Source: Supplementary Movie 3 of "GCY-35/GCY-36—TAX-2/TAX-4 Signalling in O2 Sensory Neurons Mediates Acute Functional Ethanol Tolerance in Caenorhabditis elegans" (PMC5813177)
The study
The authors place young adult worms of different genotypes on agar with or without ethanol, film their crawling, and compare speeds at two times after exposure begins. They also use calcium imaging and neuron silencing in other experiments.

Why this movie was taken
It shows npr-1(ad609) mutants, which carry a mutation in the gene for the receptor NPR-1, on NGM agar containing 500 mM ethanol and no bacteria. Companion movies show the same strain without ethanol, and other strains. Worms were kept off food for 30 min beforehand, about 10 per plate. It is a single greyscale stereomicroscope view with no fluorescent marker; worms appear dark. A filter paper ring soaked in CuSO4 solution (inner diameter 1.5 cm) confines them; the image looks stretched vertically. Recording was at 1 frame per second for 2 min, and playback is sped up 10 times. Recordings began at 10 and 30 min of exposure; which one this is is not stated. No clock or scale bar; a text label gives strain and treatment.

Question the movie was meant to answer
How do npr-1(ad609) worms move while exposed to 500 mM ethanol?

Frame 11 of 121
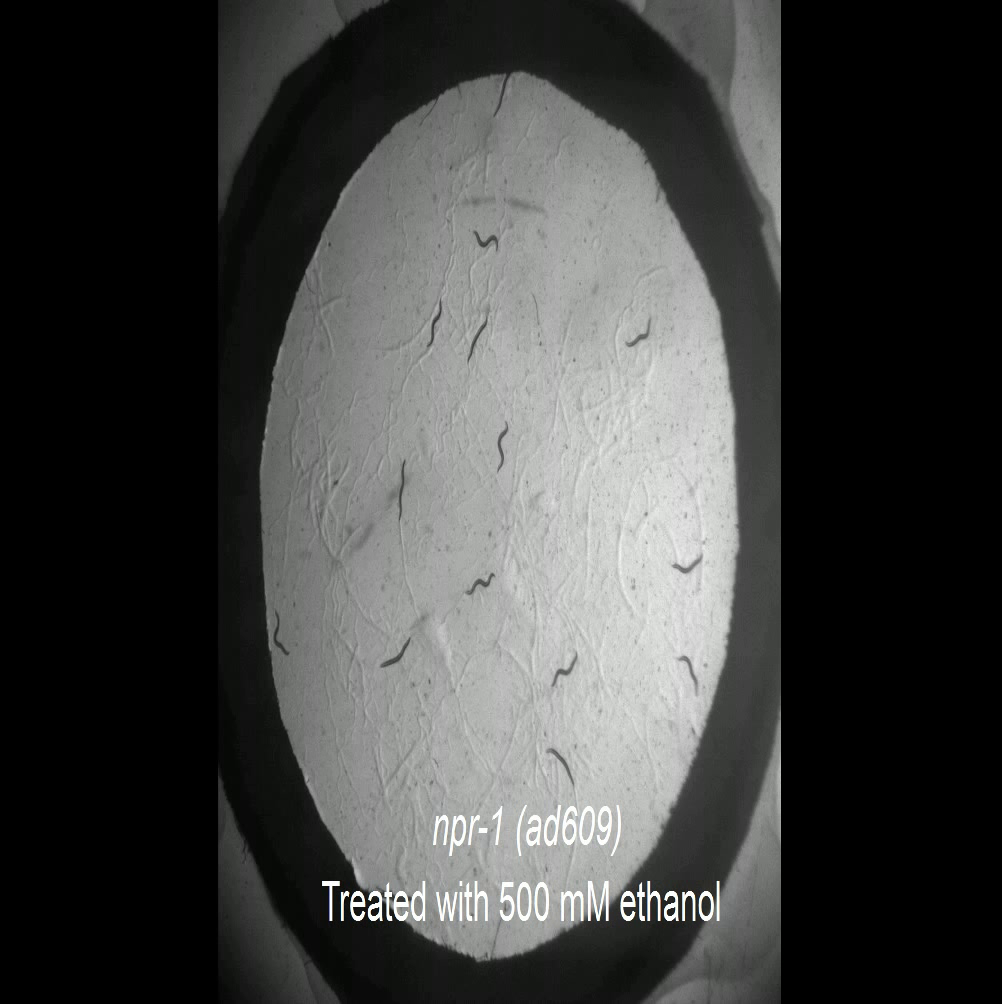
The worms here crawl by passing dorsoventral bends along the body. Excitatory cholinergic motor neurons contract body-wall muscle on one side while GABAergic neurons relax the other, and the agar's grip turns each wave into thrust. NPR-1 is a neuropeptide Y-like receptor, activated by FLP-18 and FLP-21 peptides. In other work, it restrains a sensory network centred on RMG, and its loss makes worms more active on food. Ethanol depresses crawling, partly by opening SLO-1 potassium channels, which reduces transmitter release. Earlier studies also linked reduced NPR-1 function to faster acute tolerance (PMC2862703), so the experiment asks how well mutants lacking normal NPR-1 signalling keep moving in ethanol.

Thirteen adults lie apart inside the ring of copper, which usually repels worms. A dark, worm-width line reaching in from under the paper is probably a fourteenth, partly hidden. Several hold S-shaped or multi-bend postures, so their muscles are still being bent in alternating directions; others are nearly straight or shallowly curved, though the vertical stretch flattens bends in worms lying lengthwise. Sinuous grooves across the agar record earlier crawling but not when it happened. No clump has formed, which is unsurprising without bacteria, since npr-1 mutants typically aggregate on food. Posture alone cannot tell active crawling from a pause, so their speed and any sedation remain open.

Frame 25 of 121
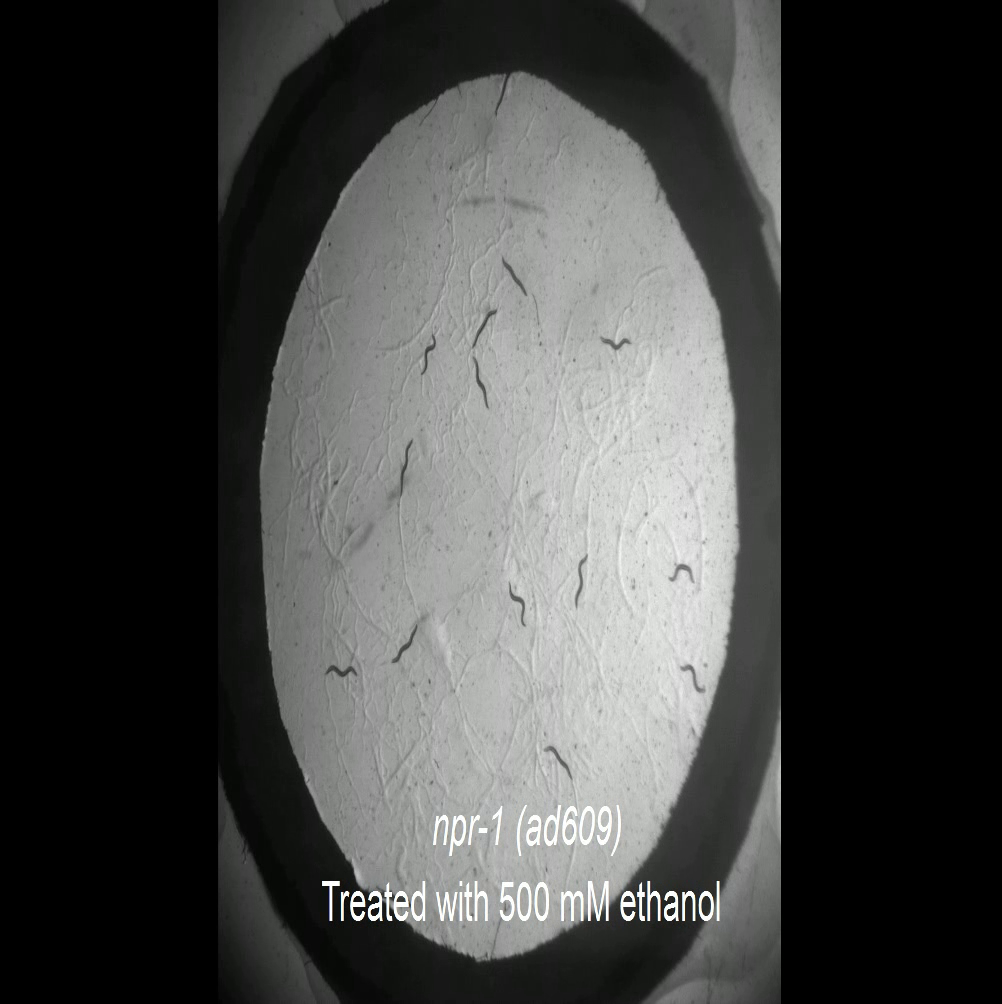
Ethanol has not stopped these mutants' locomotor circuit, but they differ widely in how well they turn bends into travel. Over about 14 s, five worms advance roughly a body length or more while their bends travel along the body. The worm at the ring edge crawls nearly two lengths inward, perhaps steered off copper by ASH and other nose chemosensory neurons. Taking the ring as a 1.5 cm circle corrects the stretch and gives about 0.08 to 0.15 mm/s for these travellers. AVB interneurons and B-type motor neurons would drive those going forward, AVA and A-type any going backward; which end is the head is not resolved.

Other worms gain little ground. One near the ring deepens from a shallow V into an arch almost in place, so its muscles still contract, and one in the upper group reverses course after advancing. The dark line at the ring's edge is a worm lying partly under the copper paper: its free end straightens, curls and straightens again without the body coming out. Its muscles work too, and copper has not driven it away. Slow worms could be partly sedated, pausing or turning; without the untreated control, ethanol's share is unknown.

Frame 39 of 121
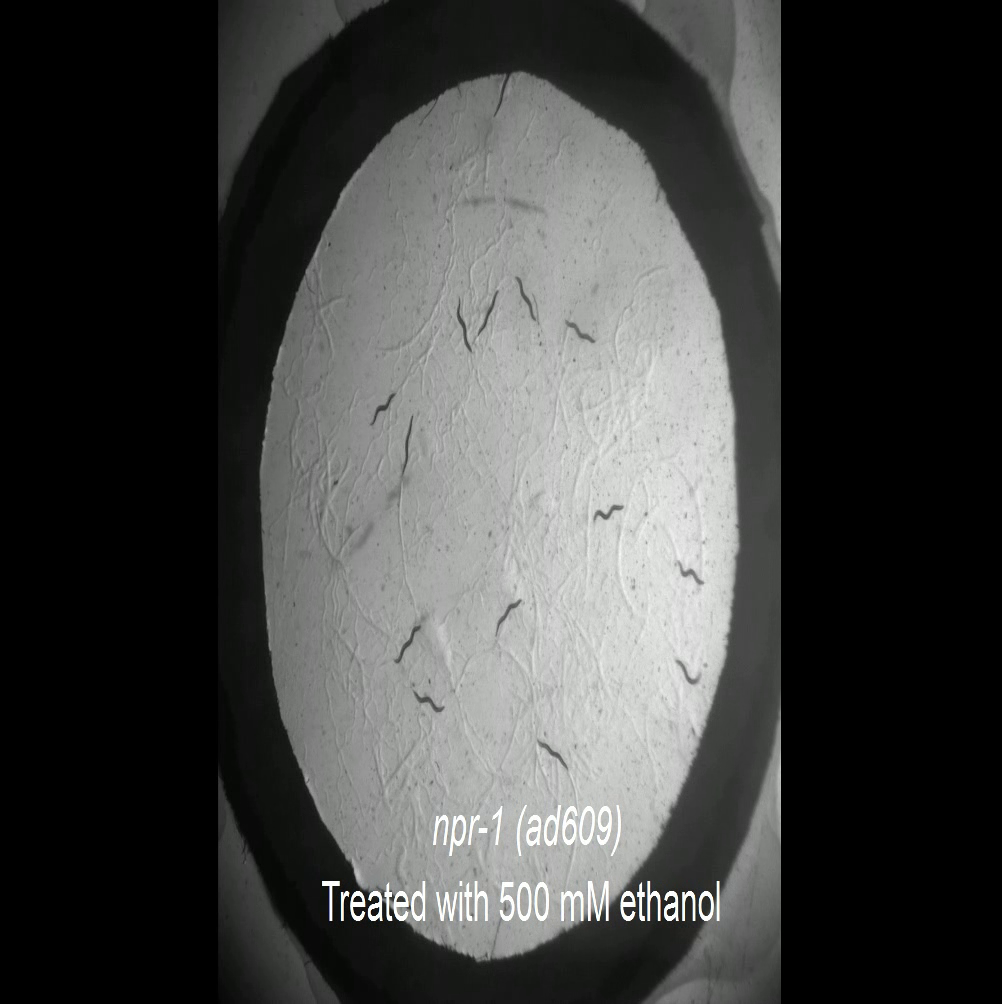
These mutants can still switch motor programs in ethanol as well as sustain crawling. Near the centre, one worm stops after travelling steadily with one end leading, then sets off with the opposite end in front. That end hooks sharply within about 2 s, the body threads through the bend, and the worm leaves on a very different heading. A steep steering bend usually belongs to the head, so the earlier travel was probably a long backward run that ended in an omega-like turn. In other work, AVA drives the reversal and SMD and RIV neurons help make the steep ventral bend, and npr-1 mutants make longer reversals than wild type (PMC5965667). Off food, such turns redirect search.

The fastest worm covers almost three body lengths, about 0.2 mm/s after correcting the stretch, so ethanol at this time has not imposed uniform sedation. Another worm approaches the copper and then draws away, consistent with ASH-driven avoidance. The worm that arched earlier now extends and re-forms its bends with little net progress, while one lower down shuffles back and forth. Their muscles still respond, so poor progress probably reflects frequent direction changes or weakly coordinated waves, not paralysis.

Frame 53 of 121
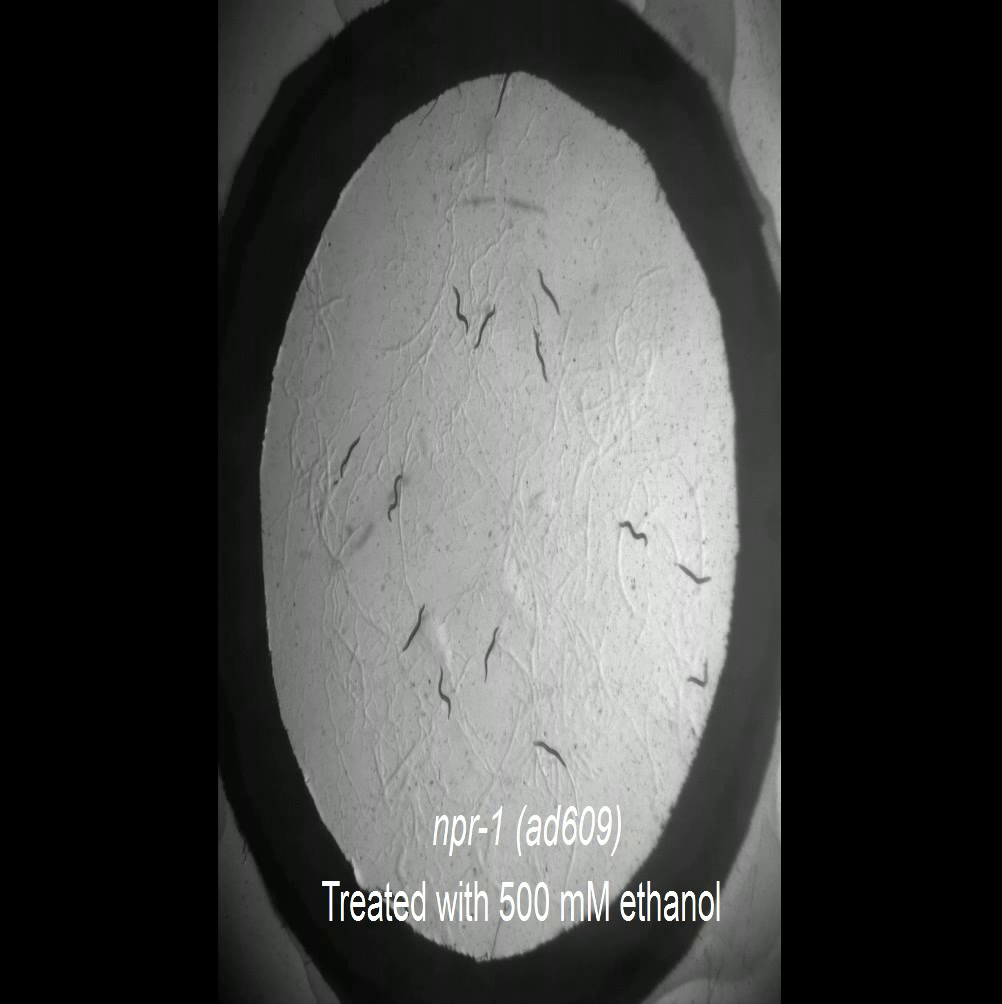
These mutants are still generating body waves in ethanol, but frequent changes of direction cancel much of their travel. At least four reverse course: two neighbours in the upper group advance and then partly retrace, a lower worm crawls about 9 s before backing up, and another creeps one way, then sets off the other way at roughly 0.15 mm/s. This suggests the command circuit is toggling between AVB-driven forward and AVA-driven backward states. Steadier crawlers make roughly 0.07 to 0.1 mm/s.

Another worm reaches the copper, draws back slightly and bends sharply, as expected if ASH detects the metal. Two more, one near the ring and one lower down, reshape their bends with almost no progress, so muscle activity and thrust remain separable.

In other work, reversals become rarer after about 15 to 30 min off food. These worms have passed that point, so ethanol, the small arena or genotype may be keeping reversals frequent; the untreated control is needed to decide.

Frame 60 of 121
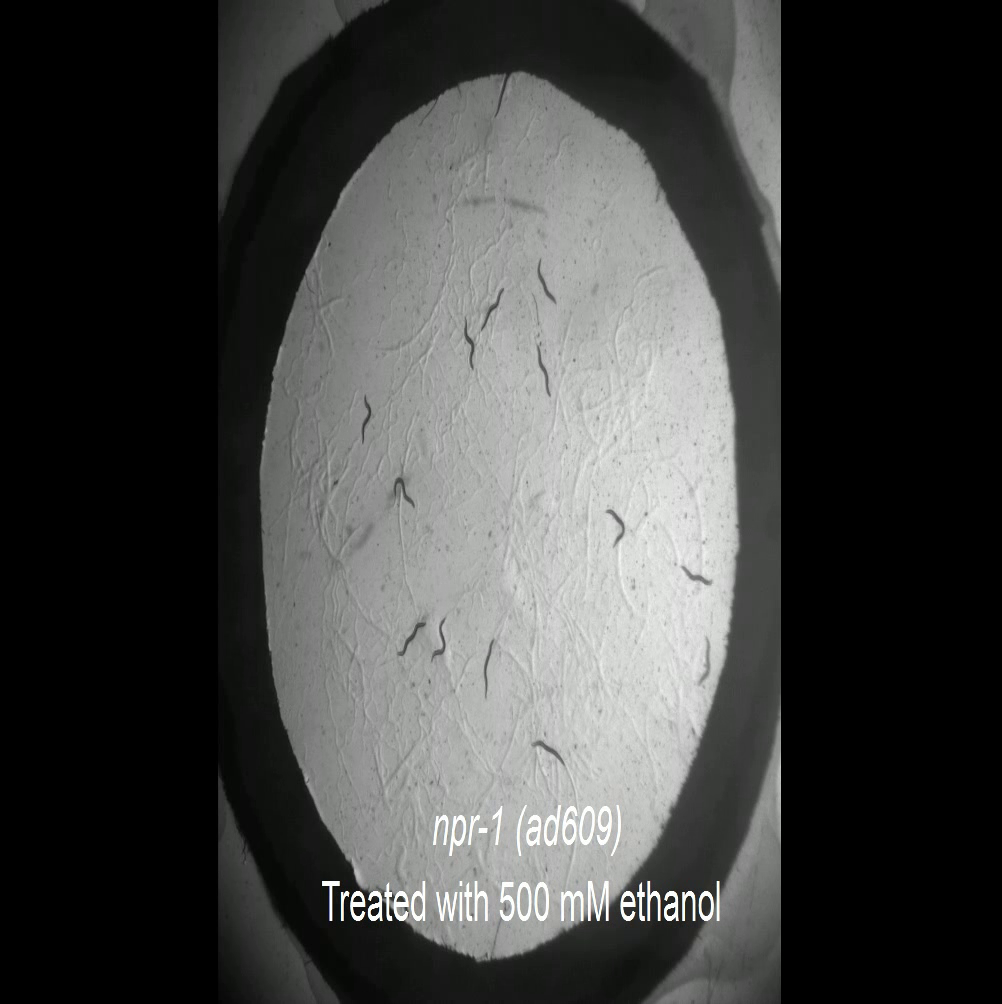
These mutants can still make steep turns in ethanol, and in the turning worm the motor pattern stays ordered along the body. This is the worm that had just set off the other way on the left of the arena. It stops backing out along that line, hooks over the end that had been trailing, and feeds its body through a nearly fixed bend until two limbs lie side by side. A run of about 7 s at roughly 0.15 mm/s, followed at once by a steep bend at the opposite end, is the order of a reversal and omega turn: AVA-driven backing, then SMD and RIV-type head bending as forward drive resumes. The ventral side cannot be identified.

Two other worms cover a little under one body length, roughly 0.12 to 0.13 mm/s after correcting the stretch. The worm folded at the copper straightens and moves along the rim, consistent with continued steering off the metal. Two upper neighbours slide past each other without staying together, so brief proximity does not start a clump off food.

The lowest worm barely shifts or changes shape. It could be pausing or sedated; seven seconds cannot separate these.

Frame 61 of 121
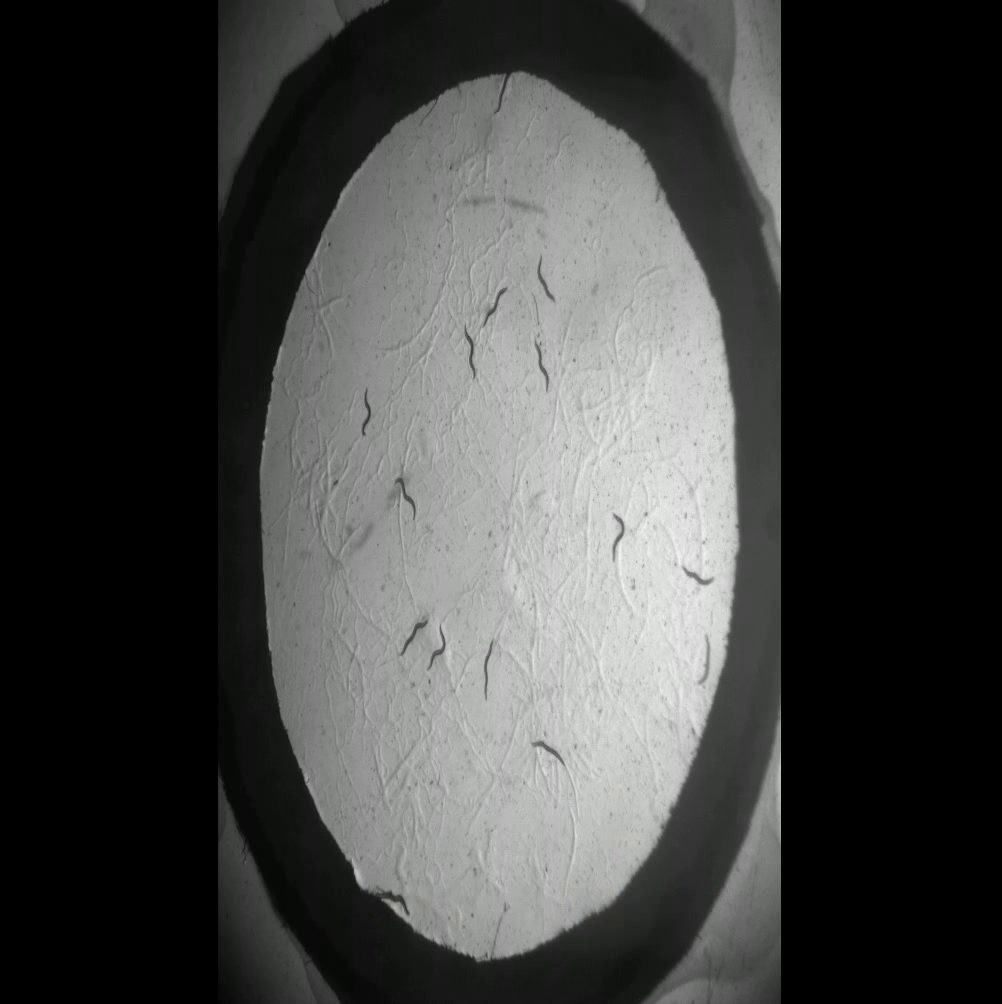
The turning worm on the left completes its reorientation: within about 1 s its shorter limb feeds almost entirely through the bend and the body straightens along the new heading, leaving only a small hook at the rear. The bend stays nearly fixed on the agar while the body passes through it, so B-type motor neurons and stretch-sensitive coupling are probably still carrying the curvature tailward in ethanol.

At least four others shift along their own axes. The worm on the right opens its V into an S and advances at very roughly 0.2 mm/s, though one second makes that estimate coarse. The worm called lowest keeps its place and posture, extending its stillness; a pause and sedation remain indistinguishable.

With the label gone, what is probably another worm appears against the copper paper. It was hidden, so it did not arrive now, and earlier counts and "lowest" may be wrong. Whether it is avoiding the copper or immobilized there needs later frames.

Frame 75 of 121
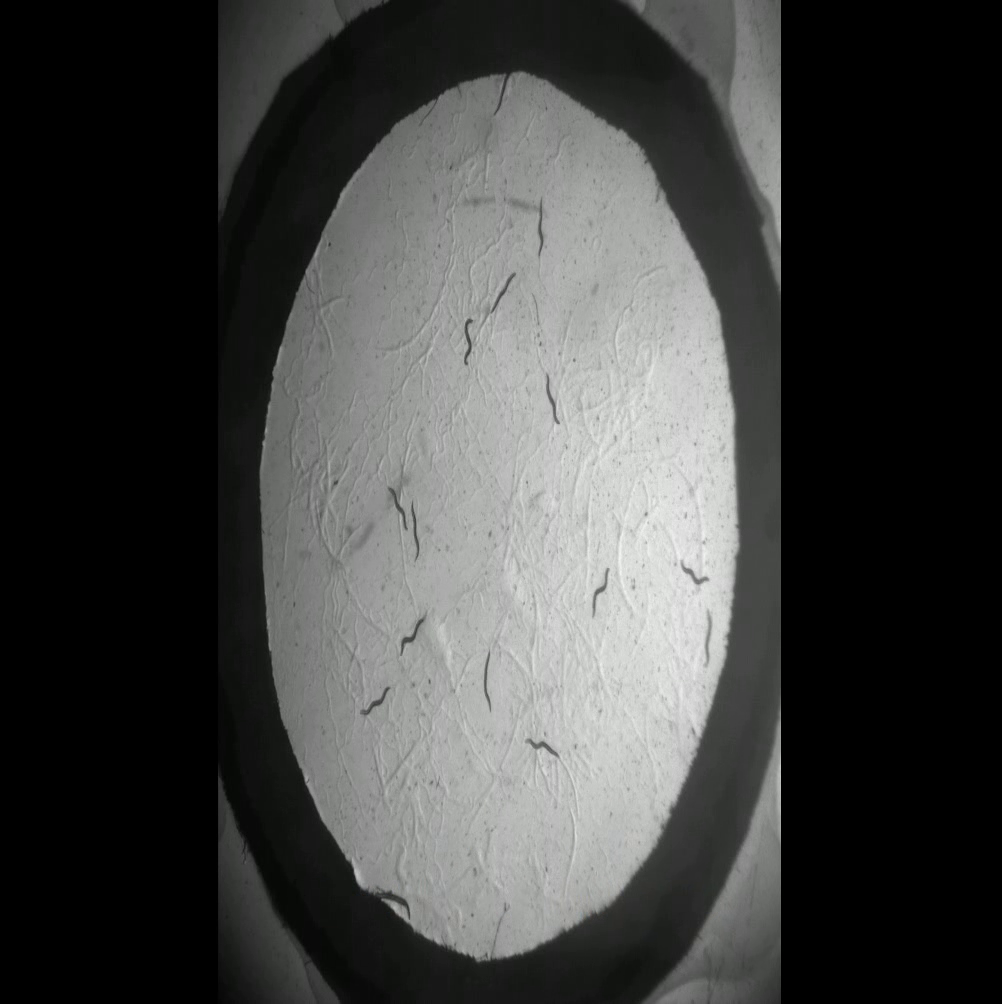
These mutants are still toggling between AVB-like forward and AVA-like backward states in ethanol. For about 9 s the worm right of centre crawls forward at roughly 0.2 mm/s, then backs up. One upper worm advances and retraces over the same period, and the worm that finished its turn makes a brief retreat before edging forward again. All three reverse at about the same time. That may be chance or a plate vibration sensed by touch neurons, though other worms keep going.

Two worms sustain travel at about 0.14 to 0.16 mm/s. One ends beside the turned worm, but the retreat helped bring them together, so this is not clear evidence of aggregation.

The worm called lowest, still for some time, re-forms its bends with little progress, which weakens the case for full sedation. The object at the copper also changes its curve in place, supporting a live worm that is not fully paralysed but remains there. Its failure to leave could reflect weak drive or entanglement with the paper.

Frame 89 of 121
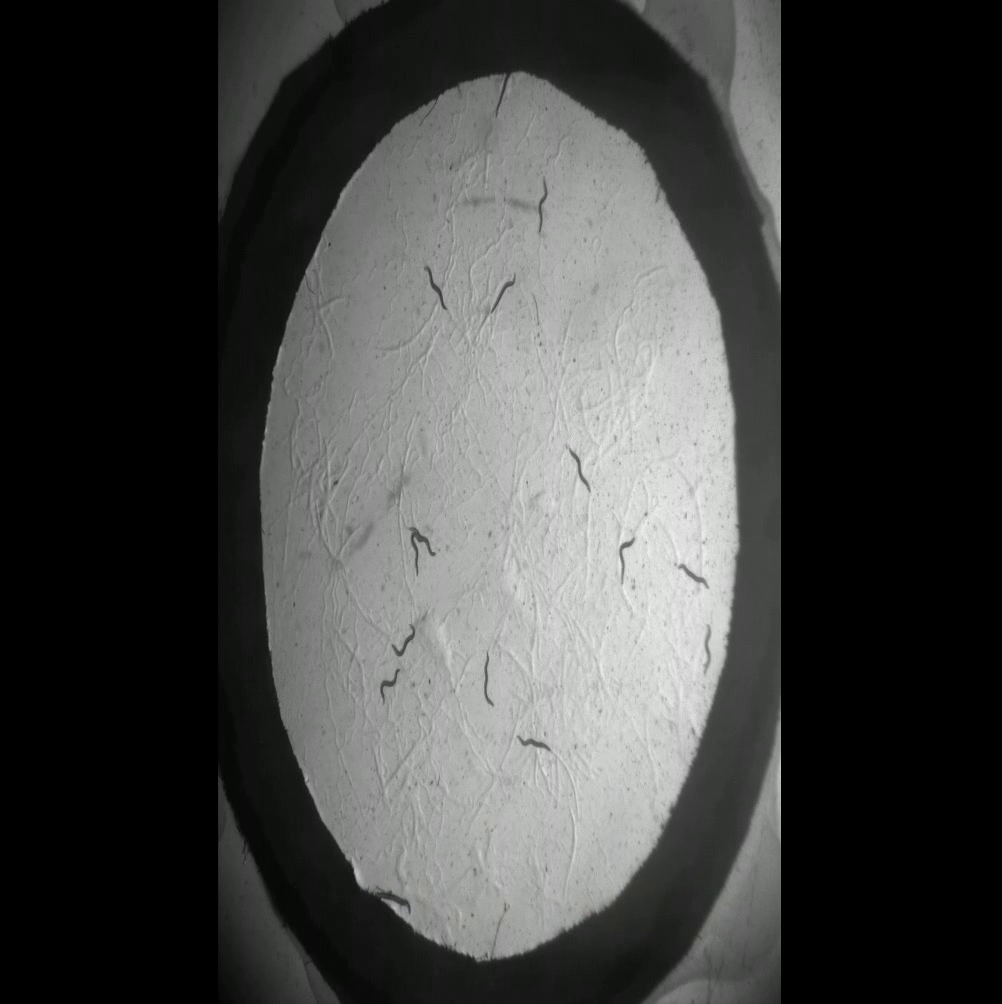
These mutants still produce ordered body waves in ethanol, and their command circuit keeps switching direction. The worm right of centre goes on backing at roughly 0.15 mm/s until about frame 84, making a retreat of about 14 s in all. It then hooks the end that had trailed and sets off on a new heading, so a long reversal closes in a steep turn. In other work, FLP-18 acts through NPR-1 and NPR-4 to shorten reversals, and npr-1 mutants back up for longer with prolonged AVA calcium (PMC5965667), so the genotype may contribute.

In the left-hand pair, one worm slides off its partner until its leading end reaches a neighbour, then backs up beside the partner again within about 5 s. If that end is the head, nose touch through ASH, FLP and OLQ may have engaged AVA; a spontaneous reversal is also possible. The pair touches, parts and touches again, but crossing paths and the retreat explain this without attraction, so it remains weak evidence for aggregation.

A lower-left worm also backs briefly at about frame 83. A shared vibration remains possible, though the central worm travels steadily throughout. An upper worm unhooks one end and leaves with the other end leading; both average about 0.1 mm/s.

Several others reshape their bends with little progress, including the worm at the copper. Their muscles remain active, so their weak travel is not paralysis, but ethanol's contribution remains unresolved.

